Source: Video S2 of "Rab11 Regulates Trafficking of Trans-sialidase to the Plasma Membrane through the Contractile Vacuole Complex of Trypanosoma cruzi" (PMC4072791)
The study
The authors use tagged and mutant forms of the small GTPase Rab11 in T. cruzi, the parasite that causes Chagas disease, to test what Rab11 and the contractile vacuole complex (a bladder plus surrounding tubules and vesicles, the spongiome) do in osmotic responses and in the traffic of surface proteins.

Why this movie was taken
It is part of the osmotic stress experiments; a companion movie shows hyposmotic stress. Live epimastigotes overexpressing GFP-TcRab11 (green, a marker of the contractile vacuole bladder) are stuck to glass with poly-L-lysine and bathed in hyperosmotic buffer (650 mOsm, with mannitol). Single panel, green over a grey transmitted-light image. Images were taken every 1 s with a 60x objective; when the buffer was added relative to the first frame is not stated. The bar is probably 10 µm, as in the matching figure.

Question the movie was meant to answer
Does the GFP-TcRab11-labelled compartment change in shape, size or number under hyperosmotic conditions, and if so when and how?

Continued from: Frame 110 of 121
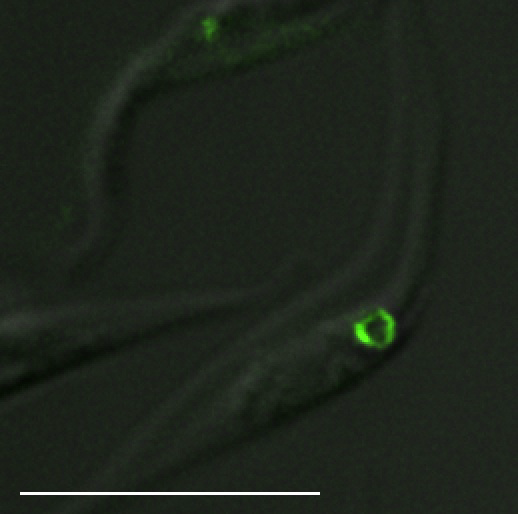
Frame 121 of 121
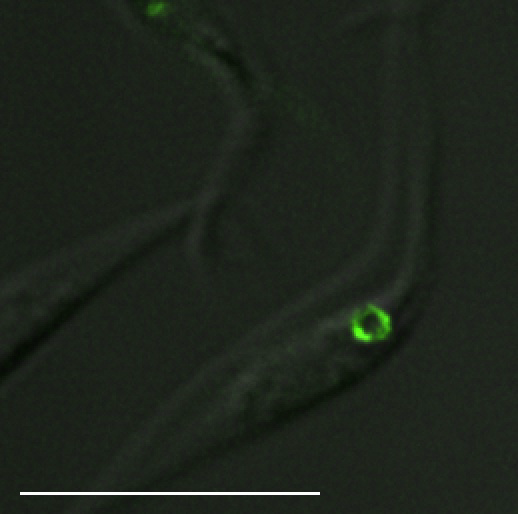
The bladder keeps its single chamber to the end of the movie, so the reorganisation at frame 110 was lasting: no second lumen returns over these eleven seconds while the cell body and flagellar base hardly move. Only a faint double wall shows briefly on one side at frame 112, perhaps a remnant of the partition. GFP-TcRab11 membrane rounds up from an angular ring into a more circular one, with bright arcs on opposite sides, as folded wall would when it evens out around a single fluid space. The outline tightens by about a twentieth in the first second and then holds steady at about 1.4 by 1.2 µm, with a lumen of about 0.7 µm, so the bladder neither discharges nor fills further; filling, if it occurred, had stopped.

Over nearly two minutes since its ring was first seen, this bladder changed from one lumen to two and back, and ended about 30% larger in outline, with no lasting fragmentation and no visible discharge. In electron micrographs, too, the central vacuole becomes rounder and larger as it fills (PMC11287019), so a bladder filling slowly without discharging fits. Slowed expulsion of water would explain this, but no untreated cell is shown. The swimming neighbour still carries one compact spot, so the labelled compartment differs between cells.

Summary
The contractile vacuole complex controls the epimastigote's water content. From other work, the spongiome collects fluid and feeds a bladder that empties near the flagellar pocket about once a minute; it is a collapsed sheet after discharge and round when full (PMC11287019). GFP-TcRab11 shows the bladder membrane, not its fluid.

In the first ten seconds the membrane formed a compact, lobed cluster about 1.2–1.4 µm long that broadened as a notch opened. Imaging changed abruptly at frame 11. The companion hyposmotic movie breaks in the same way after eleven frames, so this is probably when buffer was added. From frame 13 the membrane outlined a lumen of about 0.4 µm, lost from view at frames 19–21 and then seen again.

A second, fainter chamber was hinted at from frame 28, enclosed by about frames 36–43 and distinct by frames 57–65. From about frame 88 it widened while the first narrowed. At frames 100–104 the partition shifted, then faded, and by about frame 109 one bladder remained, with a lumen of 0.7–0.8 µm, which rounded up and held steady. No discharge or detached vesicle was seen, and the flagellum kept beating.

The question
The movie answers this partly. In the one cell followed, the labelled compartment changes shape, chamber number and size: lobed cluster (frames 1–10), one clear lumen (13–35), two chambers (about 40–104), then one larger chamber (109–121). It does not shrink. Its outline area grows from about 1.2 to 1.6 µm² between frames 13 and 121, with a brief peak near 1.7 at frames 103–110, while total label stays level. If buffer went in at frame 11, the second chamber followed within about 30 s and the merging at about 90–100 s, plus any unrecorded pause. The early change from cluster to ring is uncertain because focus, cell roll and imaging also changed; the later merging occurred in a nearly still cell and is firmer. The movie cannot show that hyperosmotic stress caused these changes. In the companion movie a cell already carries several lumens before its own break, so having more than one chamber is not specific to this stress.

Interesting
1. The bladder enlarges although the cell should be losing water: from other work, epimastigotes at 650 mOsm lose about 12–15% of their volume and do not recover it (PMC8282336). If all lumens were spheres, the merged one would hold about 1.4–1.8 times the two chambers together. Because label does not increase, folded membrane probably opened to make the larger wall. Confidence is moderate for the larger outline and low for volume, from one optical plane. Fast z-stacks with cell-volume measurement would test this; bleaching one chamber before merging would show whether their membranes were already continuous.

2. The bladder shows no discharge in about two minutes, longer than a typical cycle. Expulsion may be slowed to save water while slow filling continues. Confidence is low to moderate: brief emptying could have been missed during early movement or a recording break, and GFP-TcRab11 overexpression might itself alter cycling. Tracking the same cells in isosmotic and then hyperosmotic buffer, with untagged controls, would separate these causes.

3. Swimming neighbours mostly carry single compact spots (for example frames 50 and 100), but one is kinked or elongated at frames 32 and 55. Cells may differ in bladder state or response, or movement and defocus may hide their lumens; confidence is low. Immobilising many cells and scoring z-stacks over time would decide.

